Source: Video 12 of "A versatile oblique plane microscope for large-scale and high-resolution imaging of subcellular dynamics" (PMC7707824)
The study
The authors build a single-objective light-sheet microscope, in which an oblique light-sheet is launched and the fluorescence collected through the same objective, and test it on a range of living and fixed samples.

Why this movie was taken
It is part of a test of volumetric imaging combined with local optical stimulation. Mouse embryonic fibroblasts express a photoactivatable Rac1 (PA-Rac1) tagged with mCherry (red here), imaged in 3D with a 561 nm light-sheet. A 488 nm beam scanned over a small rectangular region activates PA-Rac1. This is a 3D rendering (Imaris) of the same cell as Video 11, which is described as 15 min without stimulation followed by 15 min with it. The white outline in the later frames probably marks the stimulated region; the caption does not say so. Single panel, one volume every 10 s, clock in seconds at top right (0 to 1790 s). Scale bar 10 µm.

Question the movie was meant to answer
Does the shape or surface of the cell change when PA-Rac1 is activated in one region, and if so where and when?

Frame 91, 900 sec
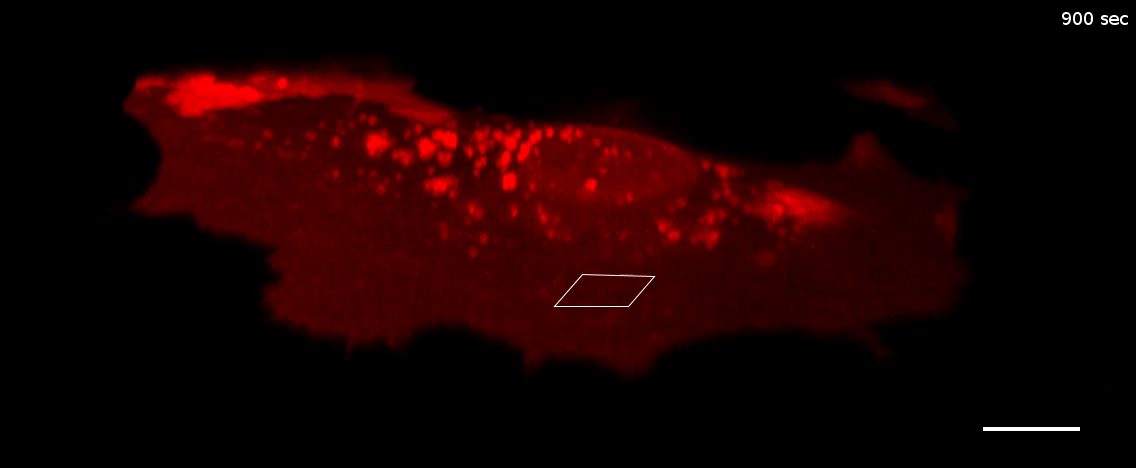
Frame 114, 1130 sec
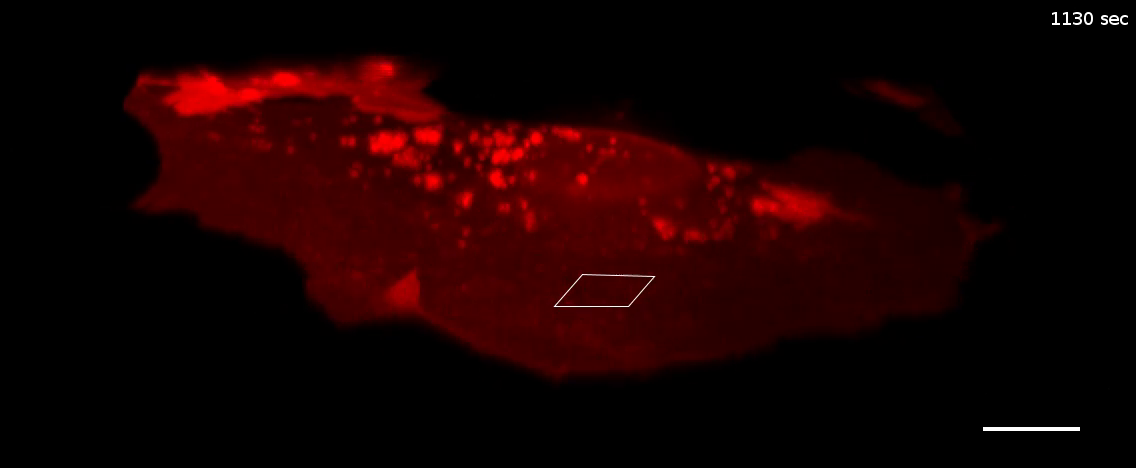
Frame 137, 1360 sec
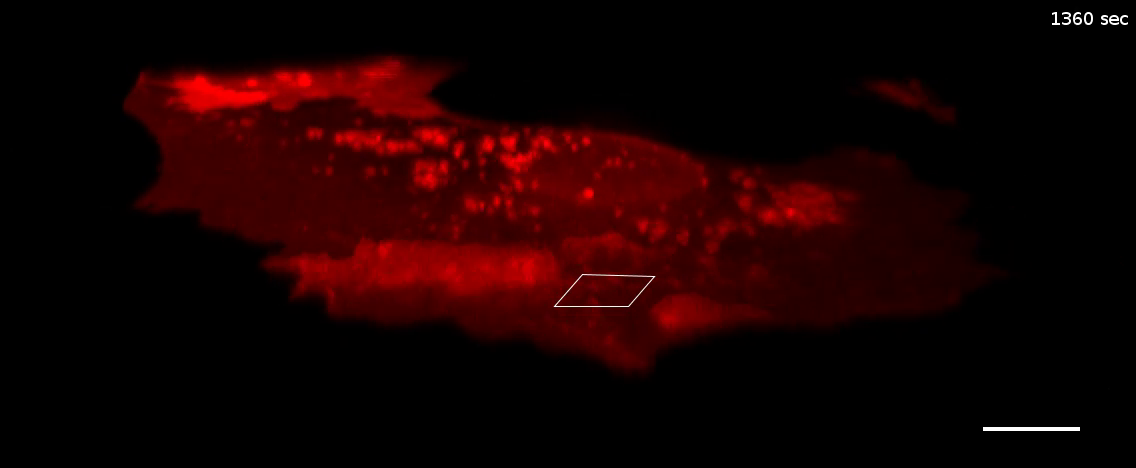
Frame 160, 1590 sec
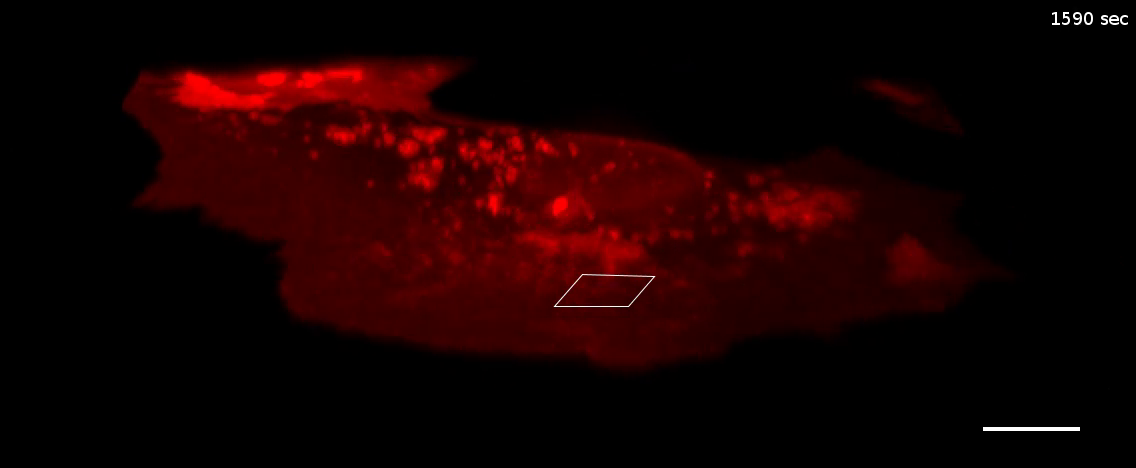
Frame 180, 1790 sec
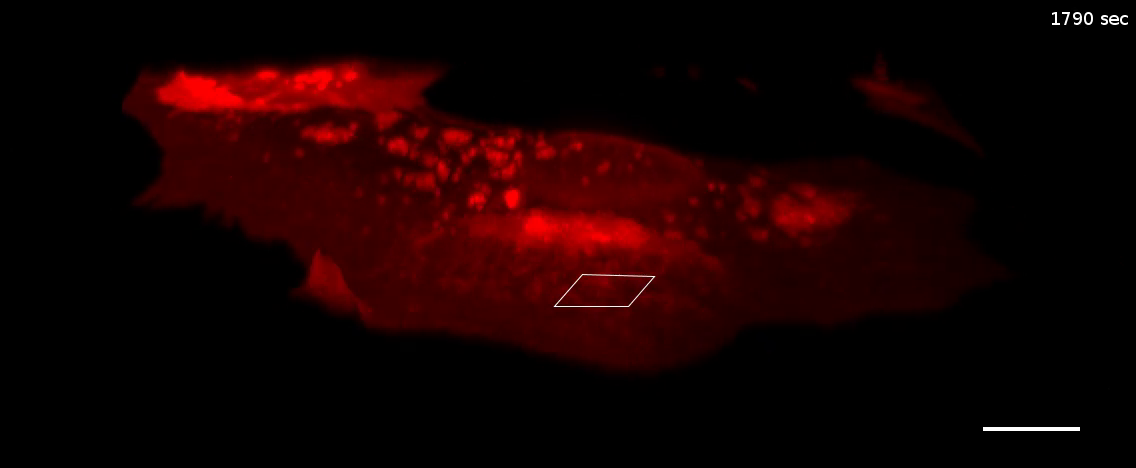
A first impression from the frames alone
Large folds recur and grow under repeated stimulation while the edge regrows. Seen: large folds appear near 1170, 1340, 1480 and 1720 s, the last two the longest, and the edge re-spreads into a smooth convex sheet between them. The cell does not settle into one lasting lamellipodium. Inference: a delayed inhibitor, depletion of a shared component, or adhesion failure at a critical sheet length could turn steady activation into relaxation cycles. Four folds in one cell cannot establish a period.

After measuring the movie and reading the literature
Light-driven cell edge repeatedly lifts and folds back
In one fibroblast, while a patch is kept activated by light, the nearby edge four times spread outward and then folded back over the cell, returning each time to about where it had been before the light, and each fold was longer at its peak than the one before.

This is one cell, one lit margin and four folds. No adhesion, actin or Rac1-activity marker is present, so the mechanism is untested.

A crawling fibroblast must push out a thin sheet and stick it down. Before light, this margin moves little and makes short, scattered folds. After light-on at 900 s it advances for about three minutes. Four folds then leave the edge at about 1170, 1330, 1480 and 1710 s and run inward at 10-15 µm/min. The first is compound, sweeping along the margin from about 1110 s. Video 11, the same cell in projection and axial view, shows the same events, so they are not rendering effects.

The first reader was right that the edge regrows between folds. Beside the patch it advances about 5, 2, 5.5 and 5.5 µm and returns within 0.5 µm of its pre-light position, 4 of 4 times; at the patch it returns to within 1 µm, 4 of 4. This holds for three edge rules, including one corrected for a brightness drop at light-on. On the far side only two folds follow an advance and the reset is threshold-dependent, so I do not claim it there.

In the axial strip the sheet stands up and falls back over the cell, which favours folding over in-plane retraction. The tip is clearly off the glass just before three of four folds, marginally before the second. But lifts over 1 µm are about as frequent before light as after it, and most lead to no large fold. Lift is therefore not a sufficient trigger. A single critical length also fails. Poor attachment is my best guess; an inhibitor wave remains possible.

'Growing' is true in one sense: the longest contiguous fold rises from about 20 to 26, 37 and 42 µm, against 16 µm at most before light. Total margin folded does not rise. Folds 3 and 4 start more simultaneously (10-35 s spread) than folds 1 and 2 (30-120 s), but 1 and 2 do not differ if the early sweep is left out. Three intervals are no period.

The paper reports large dorsal ruffles moving from edge to nucleus, faster and longer protrusions at unchanged frequency, and non-responding controls; Figure 7 shows only the first episode. Recurrence and reset are not mentioned in what I read. Nearest outside work shows PA-Rac1 ruffles lifting off lamellipodia, travelling rearward and growing over repeated pulses. Extension followed by ruffling and ruffling as poor adhesion are known.

So this is a real, clear case of a known behaviour. What may be new is the return to the pre-light line under ongoing light, in one cell. Replicates with paxillin and actin would decide.

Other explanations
1. Delayed inhibitor or Rac/RhoA oscillation (about 25%). For: minute-scale intervals, near-simultaneous folding of about 40 µm in folds 3 and 4. Against: the sheet is lost by upward folding rather than in-plane withdrawal, though an inhibitor could trigger the lift. No activity reporter; untested.
2. Shared-component depletion or membrane-tension limit (about 12%). For: re-extension takes 100 s or more. Against: later folds are longer in one frame, not smaller. Weak test.
3. Ordinary intrinsic ruffling by chance (about 8%). For: ruffles and edge lift before light, one fold at 860-890 s at this margin; the paper finds protrusion frequency unchanged. Against: mean fold length 2.9 before, 7.9 µm after; largest 16 versus 20-43 µm.
4. Fold times set by a pulsed-light schedule: unlikely. Stimulation is described as synchronous with imaging, one volume per 10 s; no 150-230 s schedule is described, but the duty cycle is not given.
5. Rendering, drift or brightness artefact: excluded for the folds by Video 11 projections and axial view.

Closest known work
Nearest: PMC8042924 (Leyden 2021, opened). PA-Rac1 under lattice light-sheet in RPE1 cells: ruffles polymerise from peripheral lamellipodia, 'lift off' and propagate along the dorsal surface, as also reported by Begemann 2019 (cited there; not found in my search, not read). Repeated on/off stimulation raised ruffle length, then height, stepwise. Same: Rac1-driven lift-off, rearward travel, growth with repetition. Left as new here: recurrence without a described off-period, under local light, with the edge position tracked back to its pre-light line.
PMC4029798 (opened, passages): local PA-Rac1 light in PC-3 cells gives lamellipodial extension, then peripheral ruffling. No reset cycle in the passages read.
PMC11507850 (review, opened, passages): summarises Borm 2005, ruffles as a consequence of inefficient lamellipodial adhesion, and Ena/VASP-rich lamellipodia prone to lift backward. Same mechanism, no optogenetics.
PMC7380942 (abstract only): Rac1/Rho oscillations drive protrusion and retraction; the biochemical rival.
PMC7707824 (source, opened): reports the ruffles, not the cycle.

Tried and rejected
Fixed critical sheet length: not supported. Growth as more margin folded per event: rejected. Strictly progressive synchronisation: narrowed to folds 3-4 versus 1-2. Lift as a light-specific or sufficient trigger: rejected, as common before light. Reset all along the margin: not shown on the far side of the patch, where results depend on threshold. Period: not claimed from three intervals. Crude strip-height measure was corrupted before light by a debris spot in the crop; replaced in checks. Automatic fold tracks that locked onto older bright folds were discarded. Edge flicker at 1070-1160 s coincides with the tip bobbing in axial view, so probably real, not jitter. First drift script errored, rerun in a check.

